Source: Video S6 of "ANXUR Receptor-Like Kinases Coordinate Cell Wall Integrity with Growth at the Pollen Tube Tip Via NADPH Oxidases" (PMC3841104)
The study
The authors work on Arabidopsis pollen tubes, cells that elongate at one end, the tip. They use mutants, over-expression lines and fluorescent sensors to ask how cell-surface receptor kinases (ANXURs) and two pollen-expressed NADPH oxidases (RbohH and RbohJ, enzymes that make reactive oxygen species) act in tube growth.

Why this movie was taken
To compare cytosolic calcium in tubes with and without the two oxidases. Left column: three wild-type pollen tubes; right column: three rbohH rbohJ double-mutant tubes. All grow in vitro, express the cytosolic FRET calcium sensor YC3.60, and were imaged on a confocal microscope under the same conditions. Colours are a computed ratio of the sensor's two emission channels (CFP and Venus), median-filtered and shown in false colour as a readout of calcium; no colour key is visible in the frames, but blue is presumably low and red to white high. Frames are 3.26 s apart, with a printed clock running from 0 to 94.54 s. Scale bar 5 µm.

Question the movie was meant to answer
How is cytosolic calcium distributed along the tubes and over time, and how do the tubes grow, in each genotype?

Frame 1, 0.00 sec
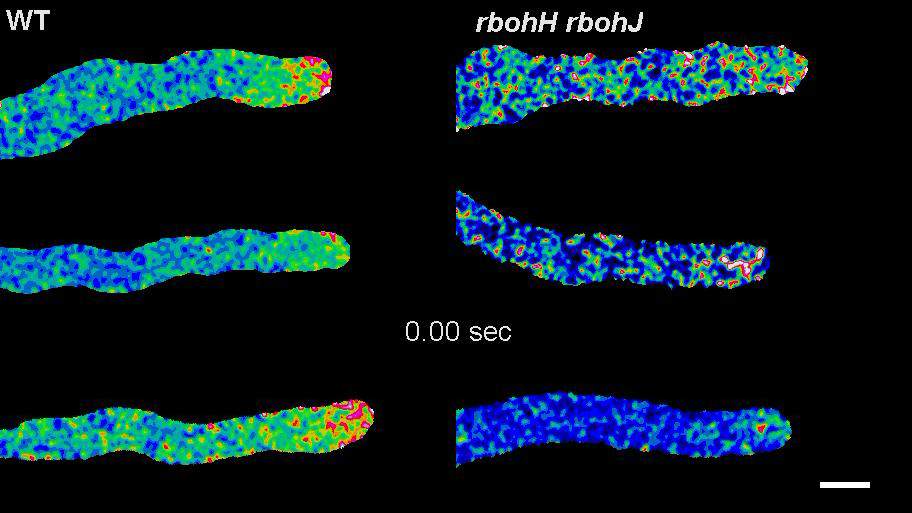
A pollen tube is a single cell that grows only at its tip, where secretory vesicles deliver membrane and wall material and turgor stretches the soft new wall. In pollen tubes generally, calcium entering through apical plasma-membrane channels, countered by pumps and buffering, keeps a steep tip-high gradient that helps steer actin and exocytosis and often oscillates. RbohH and RbohJ sit in the plasma membrane, pass electrons from cytosolic NADPH to oxygen outside, and carry calcium-binding EF hands. Their ROS could therefore both respond to calcium and promote its entry, while also altering wall stiffness. Removing both tests whether the gradient and steady growth depend on them.

At this first moment, the upper and lower wild-type tubes hold a clear apical calcium maximum, with the YC3.60 ratio falling over several micrometres into the shank; the middle tube's apex is only modestly raised, perhaps between peaks. The mutants still raise calcium near the tip, but less coherently: scattered patches in the upper tube, a compact patch in the middle one, and one small spot in the lower, otherwise low tube. Isolated specks along the upper two mutant shanks are probably ratio noise rather than local calcium release. Growth cannot be judged yet.

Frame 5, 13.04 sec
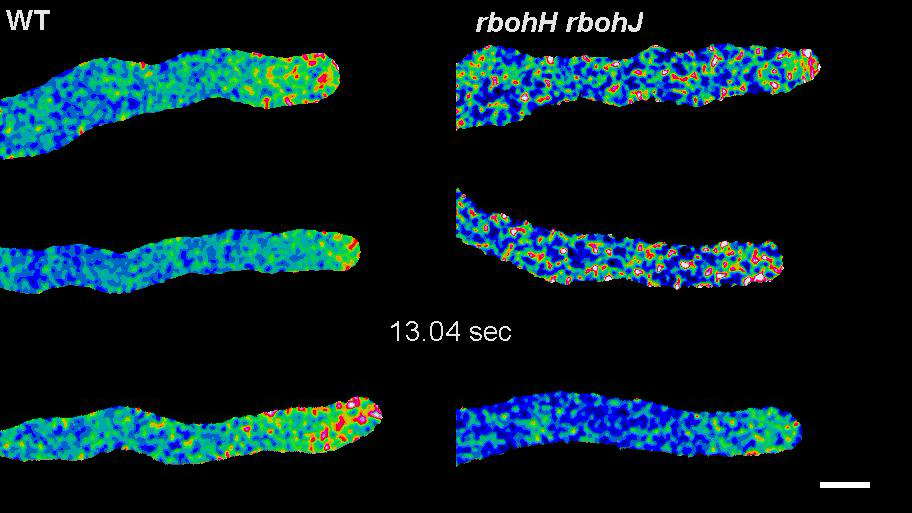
All six tubes keep extending, so neither oxidase is needed for tip growth itself over this 13 s. The wild-type tips advance roughly 0.8–1.0 µm and the mutant tips about 1.1–1.3 µm. The middle mutant makes half or more of its advance in the first 3 s and then slows, whereas the wild types move more evenly.

In wild type, the calcium maximum travels with the growing apex, implying that entry at the tip and removal behind it stay balanced. It fluctuates in strength: the middle tube's apex rises clearly at 3.26 s and eases back to a small focus, which supports my guess that it began between peaks.

Mutant calcium is less stable. In the upper tube the raised zone spreads behind the tip at 3.26 and again at 9.78 s, then contracts to the apex; in the middle one it breaks up and spreads shankward. The lower tube starts from a low ratio along its whole length and builds a modest apical gradient, whose small tip focus brightens at 6.52 s, then fades. Without RbohH/J, entry is perhaps poorly sustained, though the ratio noise in the upper two mutants exaggerates the patchiness.

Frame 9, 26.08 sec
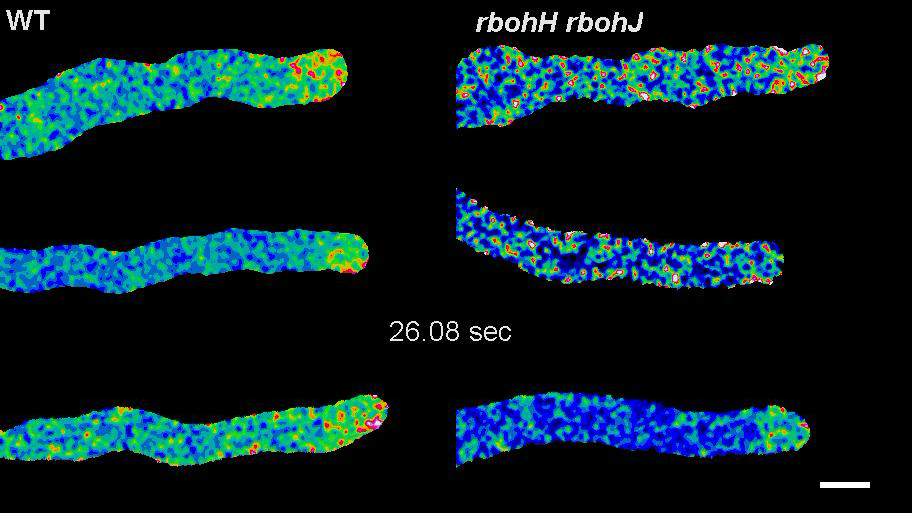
The middle *rbohH rbohJ* tube has stopped: its tip stays in place for the whole 13 s, so the earlier slowing became a stall. The upper mutant gains 0.8–1.1 µm, slowest at first, and the lower about 0.7 µm, while wild types advance smoothly by 0.7–1.0 µm. So without the oxidases a tube can still grow, but probably cannot always sustain it.

The stalled tube's calcium does not simply vanish: a patch near the apex strengthens until 22.82 s, then is largely gone by 26.08 s, without restarting growth. Perhaps exocytosis or wall yielding no longer follows calcium entry, though the noisy ratio makes that uncertain. The upper mutant's raised zone again spreads along the subapex, at 19.56 s, and draws back to the tip. The lower mutant grows steadily with a low ratio, but its shank is low too, so it keeps an apical gradient not much weaker than the middle wild type's. Its low absolute ratio could therefore be a sensor difference, and does not show that growth can do without raised calcium.

Wild-type maxima fluctuate but stay apical. The middle tube's softens slightly around 16.30–19.56 s, then rebuilds across the dome by 22.82 s, while its tip keeps moving.

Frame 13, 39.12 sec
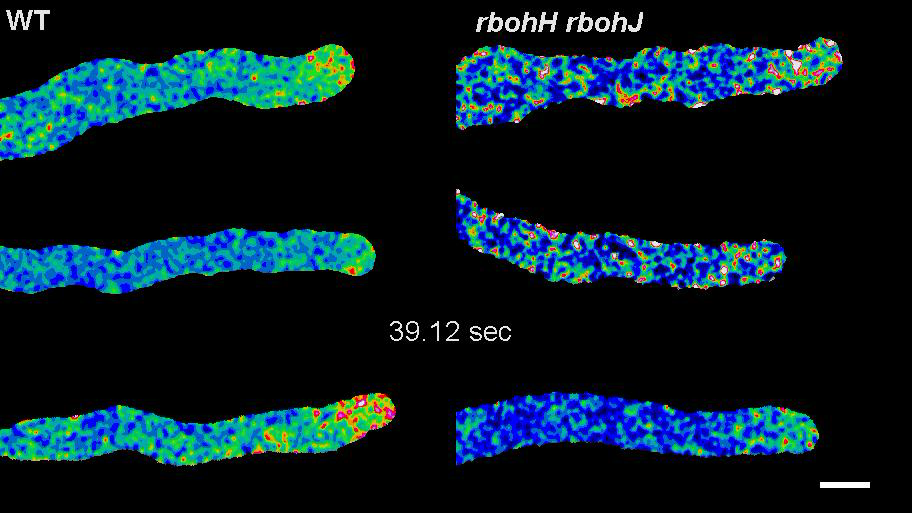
The two oxidase-lacking tubes that had kept growing still grow, and the upper one outpaces wild type, so in this tube losing RbohH/J impairs steadiness rather than top speed. It gains about 1.4 µm, against roughly 0.7 µm in wild types, nearly all before 35.86 s, then almost stops. Its apical calcium surges back into the subapex at 29.34 and 35.86 s, the ends of its two largest steps, and shrinks as it pauses. Calcium and extension may therefore still be coupled, though two surges cannot show which leads.

In the stalled middle mutant, subapical calcium rebuilds from 32.60 s, peaks at 35.86 s, then weakens. Its tip gains at most 0.2 µm, too little to call a restart. The lower mutant advances about 0.9 µm. Its calcium rises at 32.60 s to the strongest apical maximum this tube has shown, then eases over the next two frames, so this otherwise low cell can also make a genuine apical calcium peak while it grows.

Wild-type growth stays smooth even as the middle tube's maximum fades to small foci. Calcium in the lower wild type spreads backward at 29.34 s before narrowing, so contrary to my earlier contrast, shankward spread is not unique to mutants.

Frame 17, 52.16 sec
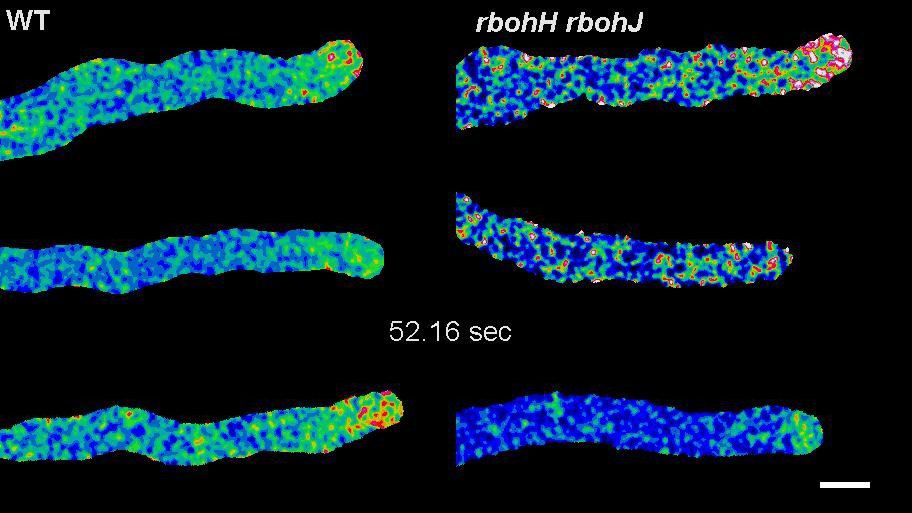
The upper *rbohH rbohJ* tube now gives a clearer order: growth first, calcium second. It stays paused until 42.38 s, then gains about 0.8 µm by 48.90 s while its apical calcium is low and scattered. Only at 52.16 s, as extension slows, does the YC3.60 ratio surge across the whole dome, to the strongest apical maximum in the field. Calcium entry may therefore follow wall stretching: in oscillating lily tubes calcium rises after growth [PMC5371762], and in oscillating Arabidopsis tubes growth leads by a few seconds [PMC5853864]. With one event and 3 s sampling this stays tentative.

The middle mutant creeps forward by 0.2–0.6 µm as a pointed apex without a coherent calcium maximum, so the slight gain I discounted was probably the start of a slow restart. The lower mutant slows, gaining about 0.2 µm by 45.64 s; its apical gradient falls to roughly half at 42.38 s but does not disappear, and recovers as the tip gains another 0.3 µm.

Wild-type tubes advance a smooth 0.7–1.0 µm even though the middle tube's calcium peaks at 45.64 s and fades by 52.16 s. Such swings therefore need not produce stop-and-go growth when RbohH/J are present.

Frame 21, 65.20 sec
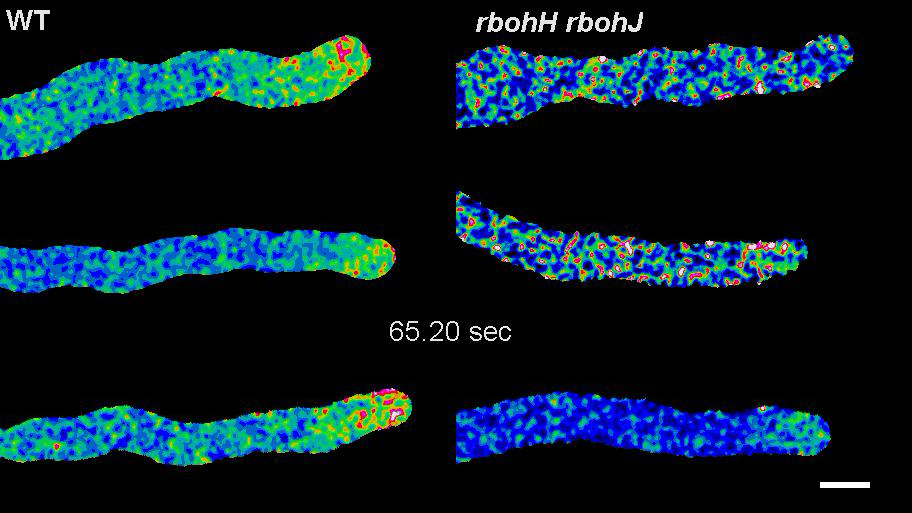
The *rbohH rbohJ* tubes swap roles: the once-stalled middle tube is now the fastest in the field, while the upper one stops. Loss of the oxidases therefore need not end growth permanently; it seems to weaken the control that keeps growth going. The upper tube's calcium surge collapses within one frame, by 55.42 s, and its tip gains 0.1–0.2 µm at most. Its apex then sits near shank level, apart from a brief rise at 58.68 s, so the standing gradient it carried while growing is lost. That resembles wild-type Arabidopsis tubes elsewhere, where arrest lowers baseline calcium and brings on spikes [PMC5853864].

The middle mutant gains 1.6–2 µm. Its apical YC3.60 ratio stays raised from 55.42 to 61.94 s, while it grows fastest, and falls at the tip by 65.20 s as growth slows, leaving a subapical patch. Here calcium and extension rise and fall together, so the growth-first order I proposed is not general, and these noisy patches cannot establish cause. The lower mutant advances about 0.7 µm with a low dome of calcium.

Wild-type tips move smoothly, by 0.8–1.0 µm. Their calcium flickers but stays highest at the apex, and strengthens in the upper and lower tubes at 65.20 s.

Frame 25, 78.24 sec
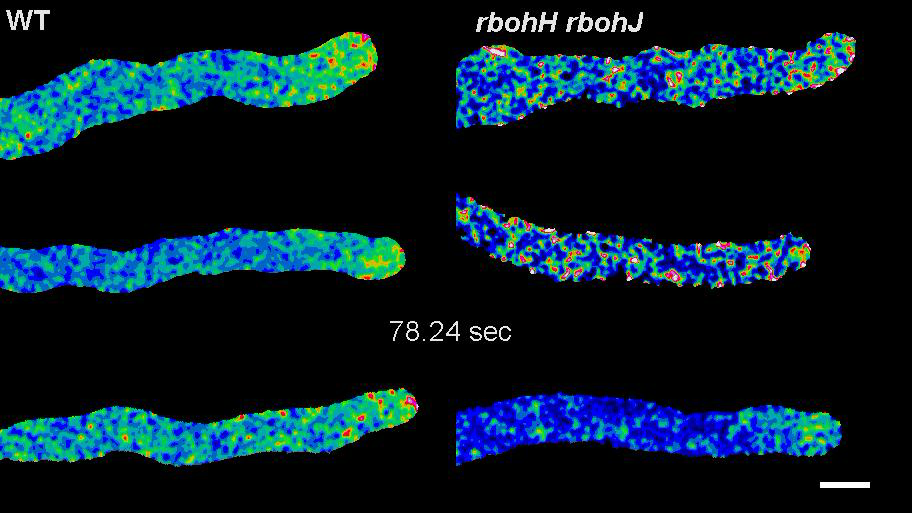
The *rbohH rbohJ* tubes swap roles again. The lower one, steady but low in calcium, now grows fastest at about 1.2 µm, while the upper and middle tubes gain only about 0.3–0.4 µm each. The nearly stalled pair still raise calcium: the upper tube's apex flares at 68.46 s, falls to shank level at 71.72 s and rises again at 74.98–78.24 s, and the middle tube forms a bright focus at its very tip at 74.98 s that mostly fades one frame later. Neither rise brings a clear growth step, so calcium peaks need not start or end one. Secretion or wall yielding may be limiting here. But wild-type Arabidopsis tubes that slow or stop also spike in calcium [PMC5853864], so the upper tube's flares may be a consequence of stalling rather than a direct effect of missing oxidases. In the lower tube the calcium dome broadens modestly as it grows.

Wild-type tips advance 0.6–1.0 µm while calcium weakens in the upper and lower tubes and flickers without a trend in the middle one. The lower tube's strong maximum drops by 68.46 s, partly returns, then narrows to the tip, so its strong calcium at 65.20 s was a passing peak. RbohH/J seem to matter more for keeping growth steady than for holding calcium constantly high.

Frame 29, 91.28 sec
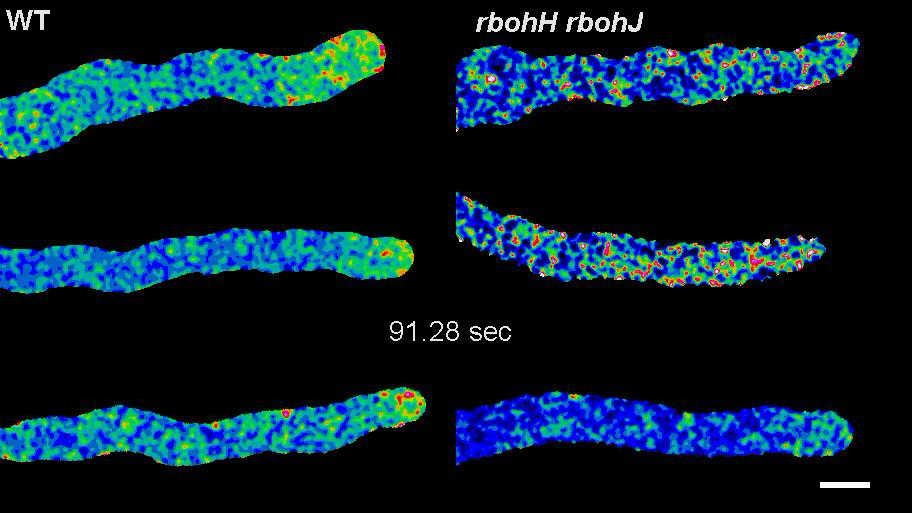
Without RbohH/J, the cells still raise calcium forcefully but do not hold the rise or reliably turn it into growth. In the upper mutant, the YC3.60 ratio surges across the apex at 84.76 s, but in the frames on either side the apex is no higher than the shank, while its tip gains only 0.2–0.4 µm over the whole interval. This tube can still admit calcium in bursts; what it lacks is a standing gradient, and either that loss or poor secretion or wall yielding could be what keeps it slow.

The middle mutant creeps until 88.02 s, then lengthens by about 1 µm within one frame, its tip narrower over the first 2 µm, though noise roughens its outline. A raised rim at its tip precedes the jump, but the similar focus at 74.98 s led to none. Perhaps a weak patch of wall yielded suddenly. The lower mutant again advances steadily, about 1.1 µm, with a low dome.

Wild-type apical calcium keeps swinging: the upper tube dips at 81.50 s, rebounds at 84.76 s and eases again, the lower strengthens until 88.02 s, and the middle peaks and eases. All three move smoothly by 0.7–0.9 µm, so their swings are gentler and stay compatible with continuous growth.

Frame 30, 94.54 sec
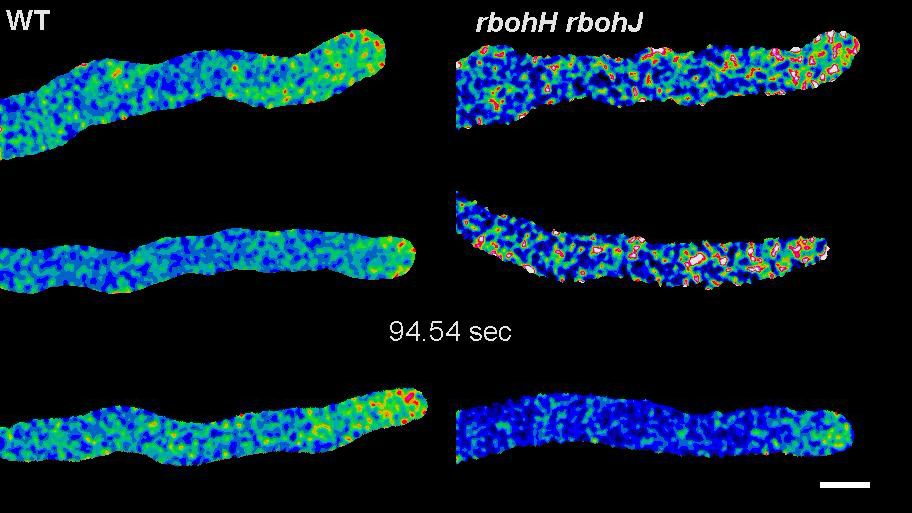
Without RbohH/J, calcium returns as another burst rather than a maintained maximum. The upper mutant's YC3.60 ratio rises across the apex and several micrometres behind it within one 3.26 s step, while its tip gains at most 0.2 µm. This is its fourth flare since 68.46 s, separated by two or three frames, so the entry and clearance machinery probably still cycles while growth stays nearly stalled. That spacing is too close to the sampling interval to give a true period; in arrested wild-type Arabidopsis tubes calcium spikes come about every 17 s [PMC5853864].

The middle mutant advances only about 0.4–0.5 µm after its jump, as calcium rises at its tip and in the subapex. That fits stretch-triggered entry after this step, though not as a general rule. The pointed end has rounded slightly, but the new segment stays narrow, about 2.9 µm wide 2 µm behind the tip, so the narrowing is probably real rather than an outline artefact. The lower mutant keeps its low apical dome.

Wild-type tips gain up to 0.2 µm. Calcium weakens in the upper tube, eases in the middle and spreads slightly backward in the lower: RbohH/J probably stabilise these swings rather than eliminate them.

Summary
The pollen tube extends at its apex, where secretion supplies membrane and wall, turgor stretches the wall, and calcium entry is balanced by removal behind the tip. Over 94.54 s, wild-type tubes gained roughly 5.5–6.5 µm and *rbohH rbohJ* tubes about 5.5–6.3 µm, so mean speeds were similar (about 3.4–4.1 µm/min). Their steadiness differed. Wild-type tips advanced 0.6–1.0 µm in each 13 s interval while their apical calcium maximum waxed and waned, weakening gradually in the upper and lower tubes. The upper mutant gained about 85% of its length by 52.16 s with calcium raised at its apex most of the time, surged in calcium, then nearly stalled; from then on its apex fell to shank level between repeated flares. The middle mutant stalled from 13.04 s to about 36 s, crept forward, sped up after 52.16 s while its apical calcium was raised, slowed, then jumped by 91.28 s. The lower mutant grew more evenly, apart from slowing between 39.12 and 52.16 s, with a low calcium dome. RbohH/J-derived ROS are therefore not required for calcium entry or extension here, but probably help stabilise both. No tube burst.

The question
Partly answered. Wild-type calcium is usually highest at the apex, falls into the shank and moves with the tip, though its strength fluctuates (0.00, 26.08, 94.54 s) and the middle tube's maximum can fade (52.16 s). Mutant calcium is less consistent: strong surges with no gradient between them (upper, 52.16 to 94.54 s), scattered patches (middle, 26.08 s) or a low ratio throughout with a modest apical gradient (lower). Growth per 13 s varies by about 15% in each wild type, but by 25, 60 and 90% in the lower, upper and middle mutants. The study's membrane-dye movie, sampled every second, shows the same contrast in another pair: the wild type is steady, the mutant alternates near-stops with fast spurts. Three tubes per genotype, 3.26 s sampling, no colour key and noisier ratios in two mutants prevent firm conclusions about patchiness, oscillation period or absolute calcium. ROS and wall mechanics were not measured, so the mechanism remains inferred.

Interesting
First, the upper mutant flares repeatedly after 52.16 s (58.68, 68.46, 74.98–78.24, 84.76 and 94.54 s) while barely growing. Arrested wild-type Arabidopsis tubes also spike, with a lowered baseline [PMC5853864], so this may be what any stalled tube does, the oxidases mattering mainly for avoiding the stall. I am confident of the flares, not of a rhythm at this sampling. Comparing stalled wild-type and mutant tubes, imaged faster and with an exocytosis marker, would test it.

Second, the lower mutant grows about 6 µm with a low ratio throughout. Its shank is low too, and its apex-to-shank contrast is nearly that of the middle wild type, so a differing sensor level or offset may be as likely as truly low calcium. I am confident of the low ratio, unsure of its cause. In-cell calibration and a membrane-tethered sensor would help.

Third, the middle mutant's newest segment is narrower than its older shank (compare 0.00 and 94.54 s). A smaller yielding zone could do this, but the lower wild type also narrows as it grows and the mutant outline is rough, so confidence that this is a mutant effect is low. A membrane dye, wall stains and diameter measurements in more tubes would test it.

